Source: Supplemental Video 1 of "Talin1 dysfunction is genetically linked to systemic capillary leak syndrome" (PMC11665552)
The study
SCLS is a rare disorder with episodes of severe leakage of fluid from blood vessels. The authors study a family carrying a heterozygous splice-site variant in TLN1 (c.7188+2T>C). TLN1 encodes talin1, a protein that links integrins to actin at cell-matrix adhesions. They test what the variant does in patient cells and in modelled endothelial cells.

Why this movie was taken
It is part of the tests of cell-matrix adhesion function in primary human skin fibroblasts. Cells were seeded in 6-well plates and filmed live at 37°C and 5% CO2 on a Zeiss Observer Z.1. The images are greyscale transmitted light, with no fluorescent marker. Six panels: top row, healthy donor; bottom row, patient (labelled "CLS patient"); columns from left to right, plastic, collagen, fibronectin. The printed clock runs from 00:00 to 06:30 h, about 10 min per movie frame (the methods state one image every 5 min, 72 cycles). Scale bars 30 µm. The delay between seeding and 00:00, and which patient donated the cells, are not stated.

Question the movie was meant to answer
How do patient and healthy fibroblasts attach and spread over time on each substrate, and do they differ?

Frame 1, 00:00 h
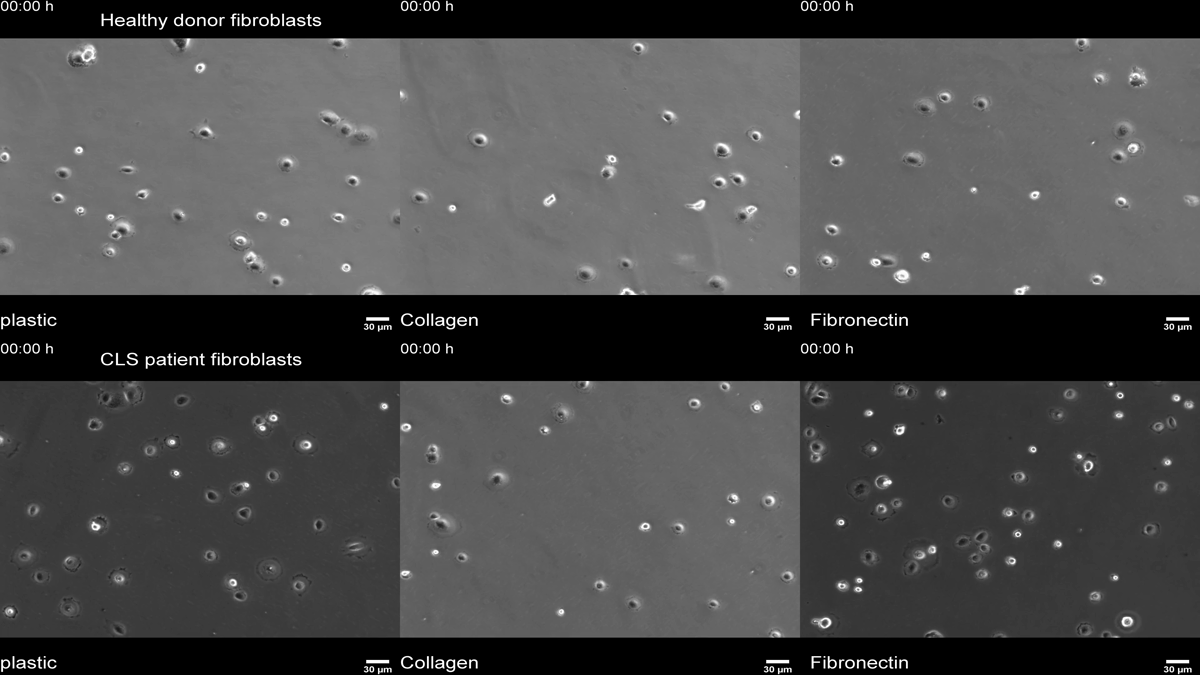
These are dermal fibroblasts rebuilding their hold on a surface after detachment. Normally, integrins bind the substrate (mainly α1β1 and α2β1 on collagen, α5β1 and αv integrins on fibronectin). Talin1's head activates the integrin, and its rod couples it to actin and recruits vinculin under tension. Adhesions then resist actin's retrograde flow, so polymerisation pushes the edge outward and the cell flattens and later polarises. On plastic, cells depend on adsorbed serum proteins, if serum is present, or on matrix they secrete. The patient's splice variant lies toward the C-terminal rod, near talin's main actin-binding site, but one normal allele remains, so any defect could be partial. The coatings ask whether it affects one integrin class or the shared talin link.

Adhesion has already begun in both donors. Most cells are still compact, and the most rounded refract strongly because they stand tall. Others are darker and lower, and several on plastic, healthy and patient alike, have extended a thin, ruffled skirt of lamella around the cell body. This isotropic early spreading means 00:00 is not the moment of contact. Almost no cell is elongated yet. Skirts seem commoner in patient cells on plastic, but unequal contrast, cell density and possibly seeding delay make that unsafe to read as a donor difference.

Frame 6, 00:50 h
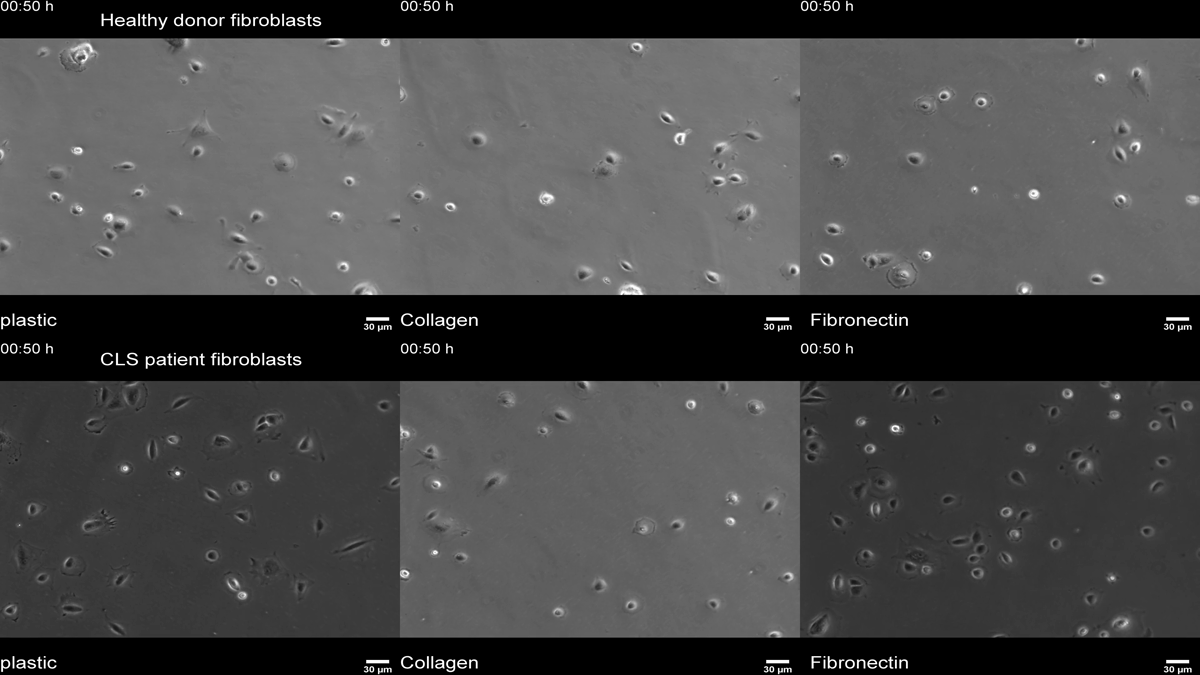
The fibroblasts are moving from attachment into active spreading, and the first are breaking symmetry. On fibronectin, one tall healthy cell flattens within about 40 minutes into a broad disc with a ruffled rim. Such outward flow in all directions is typically Rac- and Arp2/3-driven actin growth, and it needs little talin at first: human endothelial cells depleted of talin1 begin to spread but cannot stay spread [PMC2958305]. A patient cell on collagen makes a similar disc later in the interval, while a neighbour begins to elongate. On plastic, a healthy cell draws its margin into several pointed processes and a patient cell stretches into a spindle, probably because myosin II pulls on maturing adhesions while unanchored edges retract.

Progress is uneven: some cells stay round and refractile, especially healthy cells on fibronectin and cells of both donors on collagen, and one patient cell on plastic that had flattened by 00:10 stands tall again by 00:50. Patient cells on plastic and fibronectin have lost many bright, rounded profiles and more are angular, so no gross early spreading failure shows. This stage is a weak test of talin, and the normal allele, or talin2, which human foreskin fibroblasts also make [PMC2958305], could suffice. Unknown seeding delay and differing density prevent ranking donors or coatings.

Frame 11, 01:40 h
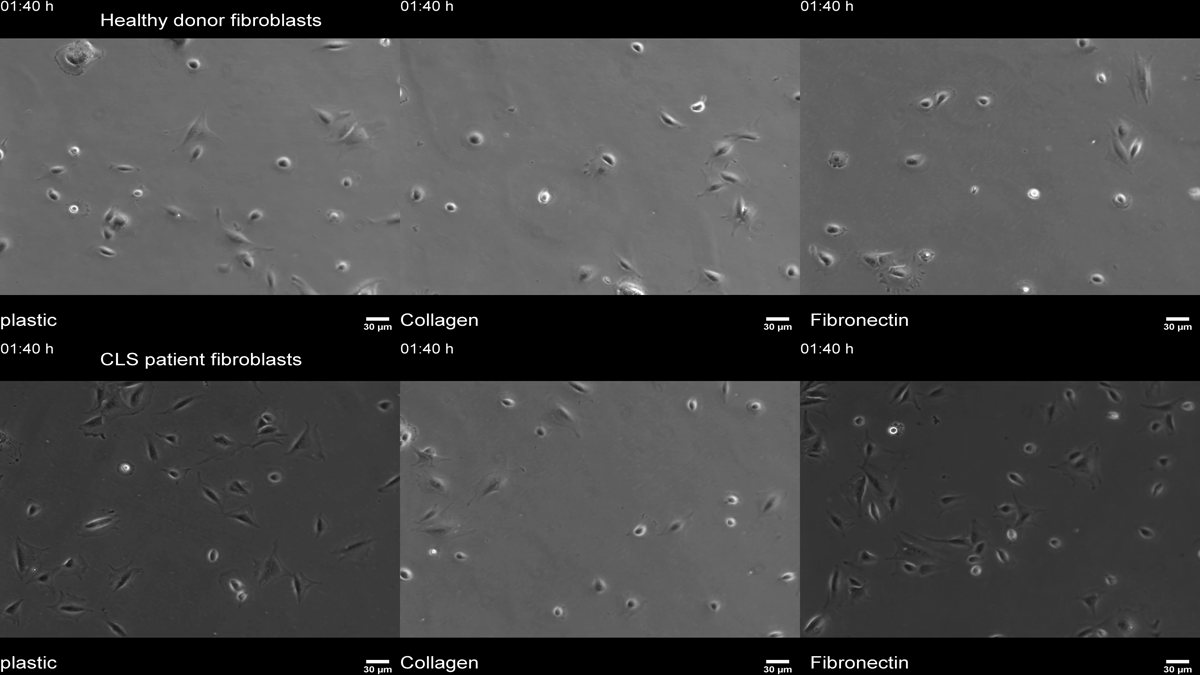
Both donors' fibroblasts are now shifting from spreading in all directions to polarising, and some lose ground they had gained. Patient cells on plastic and fibronectin stretch into spindles and pointed polygons, and healthy cells elongate on all three surfaces. The healthy disc on fibronectin keeps its hold, but its smooth rim becomes scalloped and spiky. Probably myosin II pulls the edge inward between points where integrin-talin-vinculin adhesions resist.

Where anchorage loses, spreading reverses. The body of the patient disc on collagen rounds up over about 20 minutes, leaving its rim and then thin retraction fibres on the surface. A flattened healthy cell on plastic starts to stand up within ten minutes, though its skirt takes about another half hour to withdraw, and a second healthy cell there pushes out a skirt around 01:10–01:20 and loses it by 01:40. All three end compact but stay in place, so they are still attached. Contraction may outrun adhesion reinforcement, although adhesion turnover or cell stress could also do it. Failure to stay spread is what talin1-depleted endothelial cells show [PMC2958305], but because both donors do it here, this rounding cannot be pinned on the talin1 variant.

Many cells on collagen, and many healthy ones on fibronectin, remain compact. Patient cells therefore still polarise without an obvious defect, though adhesion strength is not measured here.

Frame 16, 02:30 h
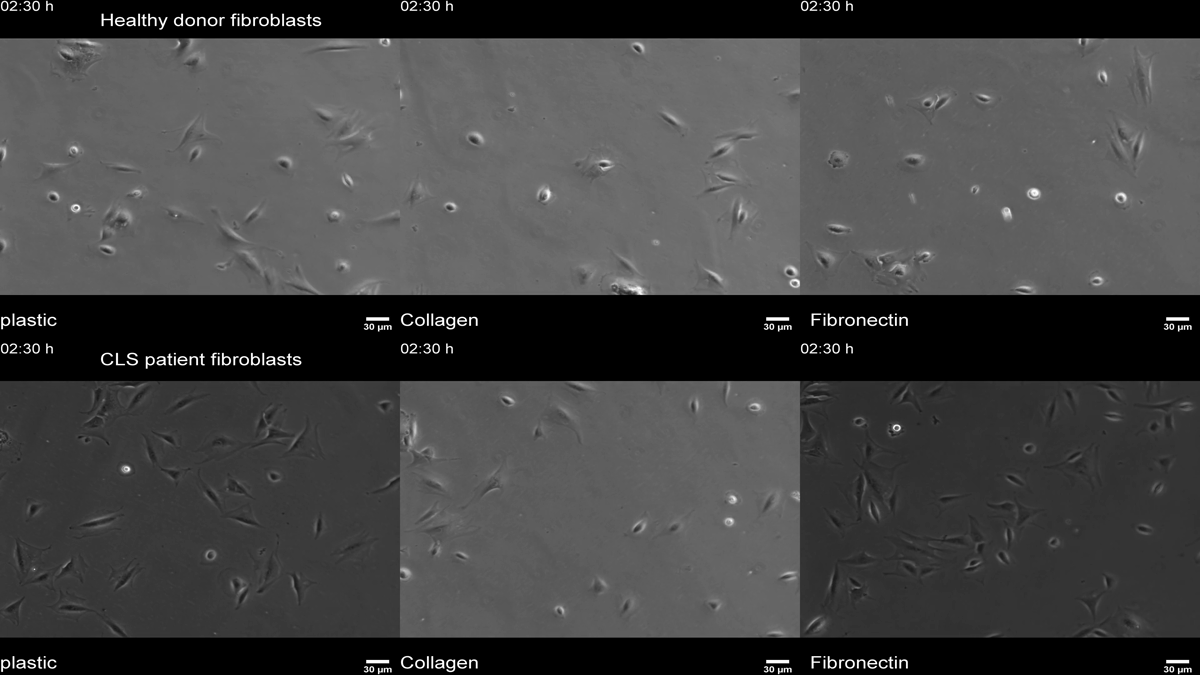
The fibroblasts are consolidating their hold, and late cells are now joining the polarised ones. On plastic, two compact healthy cells draw out into spindles by about 02:10–02:20, and patient cells that sat rounded in clusters flatten into spindles and polygons. On fibronectin, patient cells make the same change. On collagen, one healthy cell extends a broad, ruffled lamella, and the patient cell that had rounded up elongates, so losing the first spread shape need not be final. Probably adhesions now mature fast enough to bear actomyosin tension, letting a cell pull along one axis without peeling off.

Anchorage still fails in some healthy cells. On fibronectin, a skirted cell withdraws its skirt and rounds up by about 02:30. On collagen, a refractile cell with a short stalk, which had paused beside a neighbour until about 01:20, moves 25–40 µm every 10 minutes, turns sharply and leaves; it may be drifting on a loose tether or crawling in an amoeboid way. Another refractile cell enters the fibronectin field and moves in a nearly straight line at about 45 µm every 10 minutes, which fits a weakly held cell carried by medium flow.

Round cells persist in both donors, while patient cells keep polarising.

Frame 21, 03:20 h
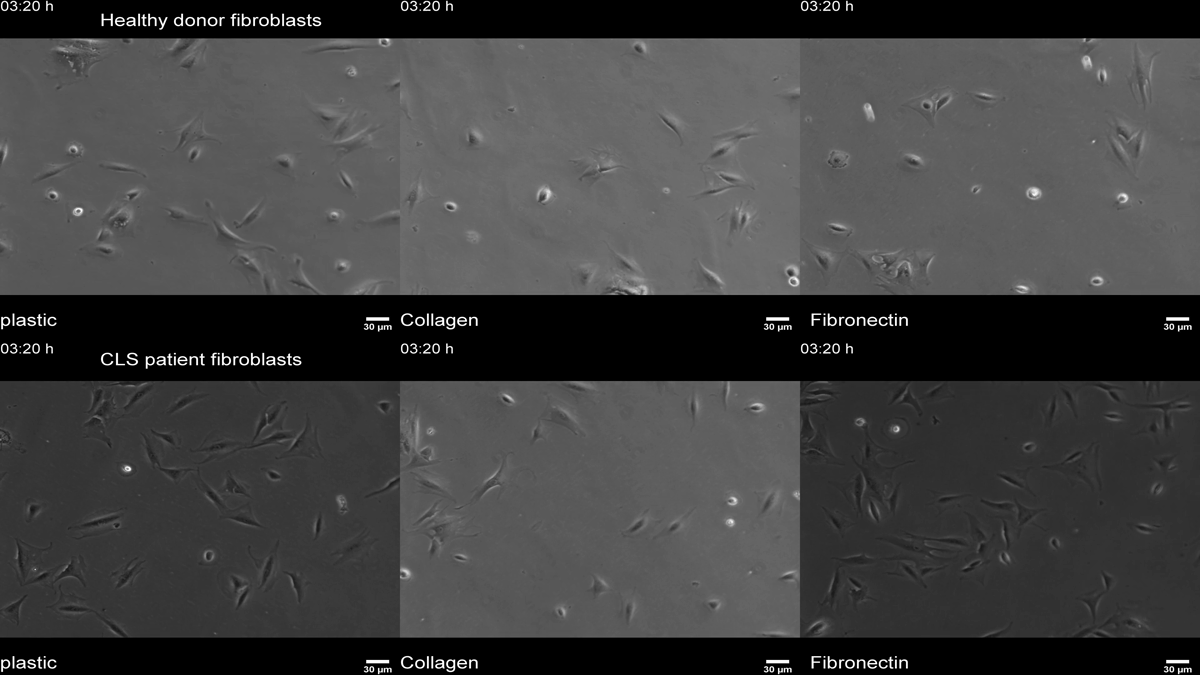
The attached fibroblasts are now mostly remodelling the hold they have. On plastic, a healthy cell lengthens into a long, tapered spindle and a refractile neighbour flattens and darkens. On collagen, the healthy cell with the broad lamella draws it into pointed processes, while patient cells become more slender or angular. Probably myosin II now concentrates tension along fewer adhesions, which strengthen as talin unfolds and binds vinculin, while the edges between them retract.

Late spreading can still begin in all directions. On fibronectin, a patient cell that had stayed tall and round with a restless margin puts out a thin, circular lamella at about 03:10, roughly 35 µm across by 03:20. Its edge machinery was therefore delayed rather than disabled.

Some cells have no firm hold. Two refractile healthy cells cross the fibronectin field in nearly the same direction, about 40–75 µm per 10 minutes; one passes a round cell that stays put, supporting transport by medium flow. It also shows that a round cell can be anchored. A blurred cell crosses patient plastic just as fast, so such drift is not confined to healthy cells. Whether the drifters detached or never attached is unknown.

Stationary round cells remain in both donors, and no clear patient-specific loss of spreading appears.

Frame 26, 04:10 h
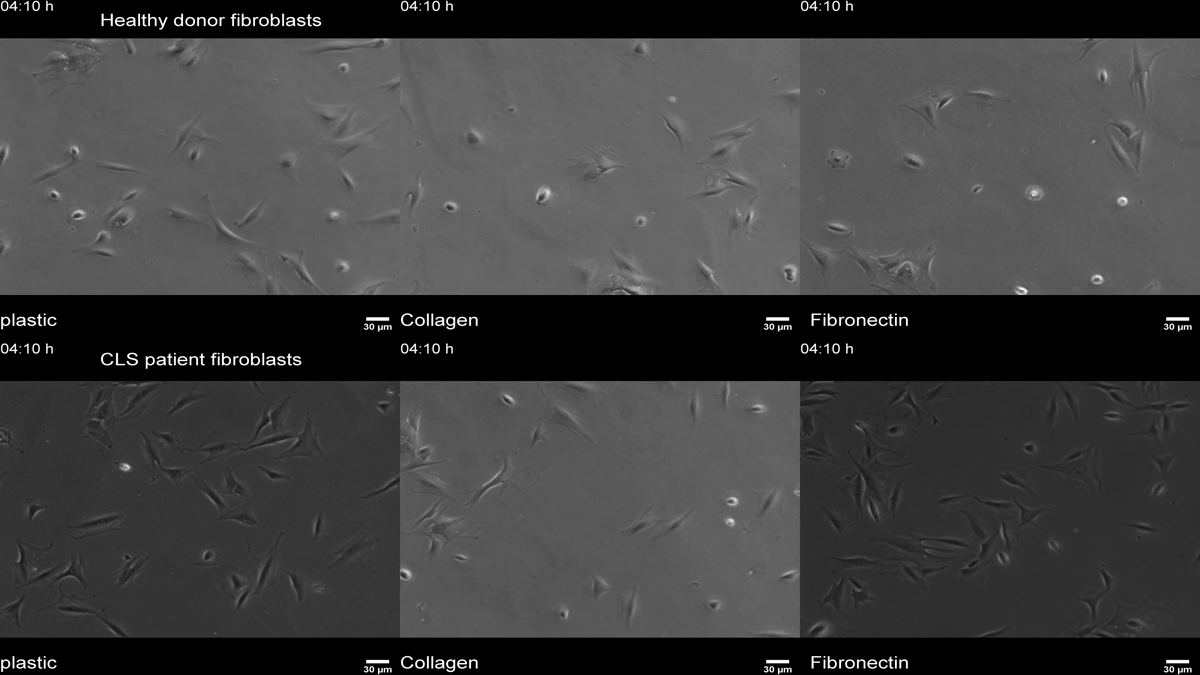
The fibroblasts are settling into a slow phase: most spread cells keep their place and shape, while stragglers are still recruited. On fibronectin, the patient cell with the new circular lamella widens it to about 45 µm by 03:30 but keeps a tall body until about 03:50, then loses refractility and darkens over some 20 minutes. Its edge advances well before its body sinks. Another patient cell there becomes angular, and a compact healthy cell draws out pointed processes beside an elongating neighbour. On healthy plastic, two cells that had lost their early skirts spread again: one becomes three-pointed and the other lengthens. On collagen, small patient cells lengthen or turn triangular. Delayed flattening fits a threshold: probably enough integrin-talin links must form before actin growth outpaces contraction, although slow recovery from detachment could also delay a cell.

Curved edges between pointed ends suggest that myosin tension is now borne at a few adhesions, probably with slow turnover.

A drifting patient cell crosses plastic and leaves, and a round cell newly appears among healthy cells on collagen, so unanchored cells remain in both donors. Stationary round cells also persist in both, including an unchanged patient pair on collagen. Late patient spreading on fibronectin argues against a complete block, but a subtle delay remains possible.

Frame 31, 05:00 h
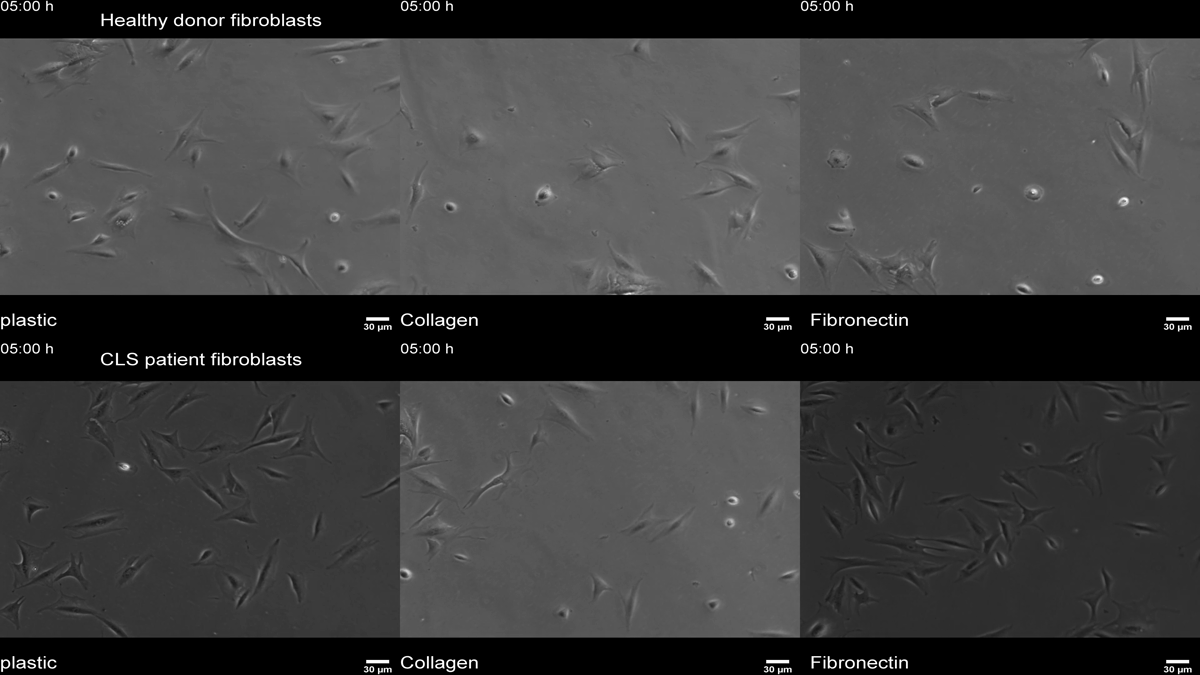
The attached fibroblasts are adjusting shape around a largely settled hold, while a few stragglers of both donors still spread. On patient plastic, a cell that had stayed round for about four hours elongates along a thin process. On healthy plastic, the long spindle extends one end toward a neighbour, which suggests that new adhesions form at a protruding tip while older ones still anchor the body, and a cell that had earlier lost its skirt lengthens into a tapered body. On healthy fibronectin, a tall round cell surrounds itself with a thin, ruffled skirt by about 04:30, so it begins isotropic spreading hours after its neighbours polarised. On patient collagen, the small triangular cell draws out sharper corner processes. Probably actin growth and myosin II contraction are now nearly balanced in most cells, with integrin-talin links turning over locally.

The round healthy cell that appeared on collagen never gains a hold: it travels about 70 µm every 10 minutes and leaves by 04:50, while a nearby refractile cell stays put. This again fits transport by medium flow. The stationary patient pair on collagen remains round, so attachment there still does not guarantee spreading. Patient cells on all three surfaces keep their polarised shapes, showing no gross loss of maintained anchorage, though adhesion strength remains untested.

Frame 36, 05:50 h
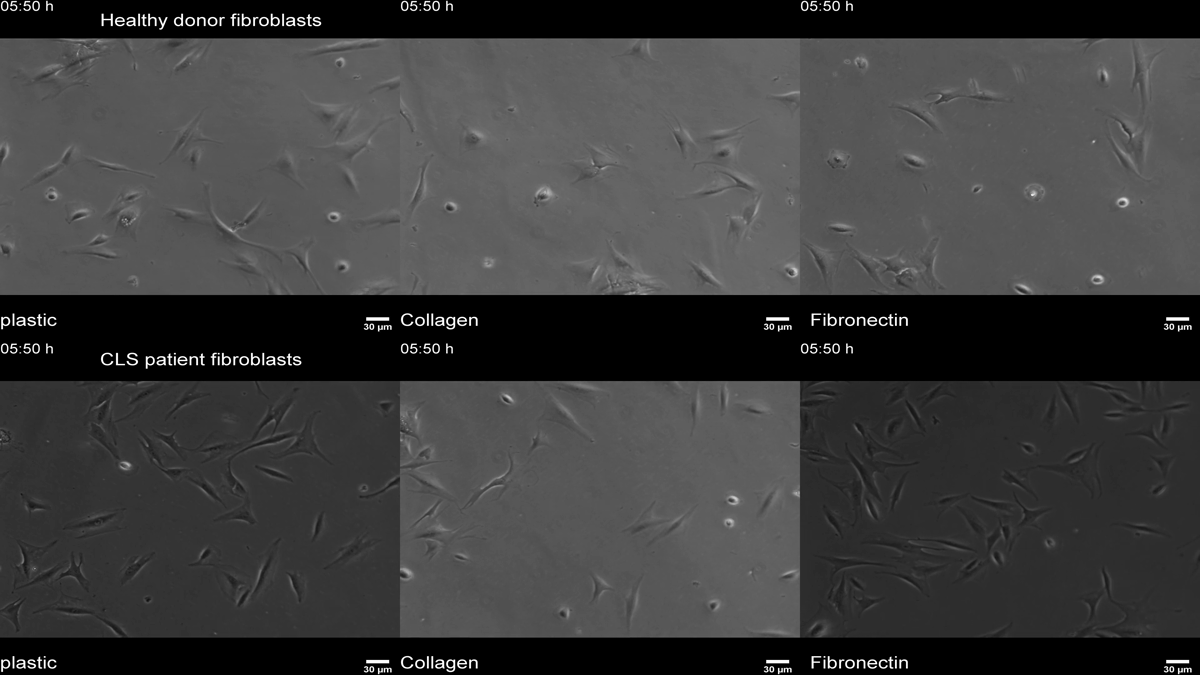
Fibroblasts that already have a hold are mostly trading reach between extensions, while late cells gain or lose shape. On healthy plastic, a cell that had stayed compact for five hours loses its bright halo and lengthens end to end with a spindle it already touched. Contact may have helped it flatten, though one case cannot show that. On collagen, a stationary refractile healthy cell continues a gradual loss of brightness, with small ruffles at one corner, and the skirted healthy cell on fibronectin keeps its margin with little further widening. This slow progress is compatible with the threshold idea, although slow recovery from detachment remains possible. Delay is therefore not confined to patient cells.

On patient fibronectin, a small elongated cell shortens and becomes round and refractile from about 05:20. Weakening adhesion, stress or entry into division could do this. On patient plastic, a cell in the upper cluster draws out a long, curved process that meets a neighbouring spindle by about 05:40, so these cells can still advance a protruding tip, probably by local adhesion turnover.

A round healthy cell lying over a spindle on fibronectin moves away at roughly 15–60 µm every 10 minutes, while the spindle stays. Drifters also cross patient plastic. The round patient pair on collagen is still unspread. No gross donor difference shows.

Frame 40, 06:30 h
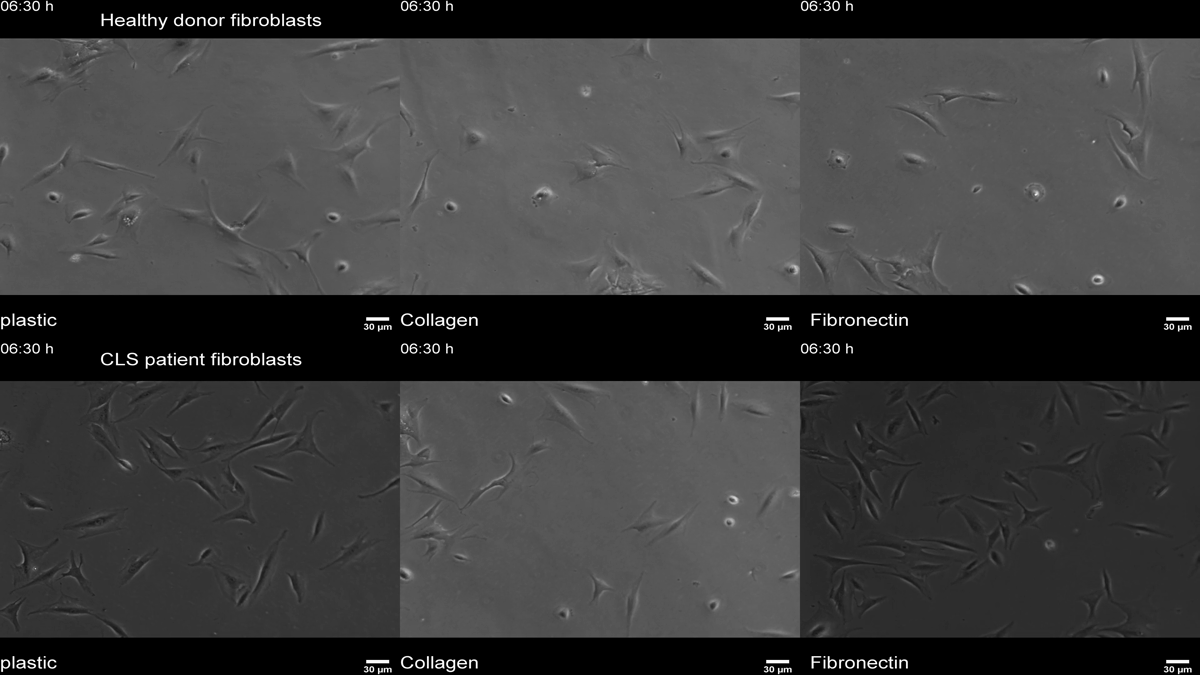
The fibroblasts end the movie on a slow plateau, with most holds kept and a few extensions exchanged. On patient plastic, the curved process that met the neighbouring spindle thins and shortens at its tip by about 06:10, leaving at most a faint strand, while the spindle's own tip slides a few micrometres past it. The junction was therefore short-lived or weak, probably because local adhesions let go under myosin II tension. A spindle lower in the same field meanwhile lengthens at one end by roughly 10–15 µm, so patient cells both gain and release anchorage.

Late flattening continues in both donors. On patient plastic, a cell that had stayed tall since about 00:40 loses brightness and elongates where a neighbour's tip meets it. On healthy fibronectin, a refractile cell that had lost its skirt hours earlier dims and begins to elongate, while its skirted neighbour keeps its margin. On healthy collagen, a round cell travels steadily at about 45–75 µm per 10 minutes past the ruffled cell without being captured, consistent with flow carrying an unanchored cell.

The patient pair on collagen never spreads. Even so, most patient cells polarise on every surface, so no gross attachment or spreading defect shows. Subtle kinetic differences, adhesion strength and force transmission remain unresolved.

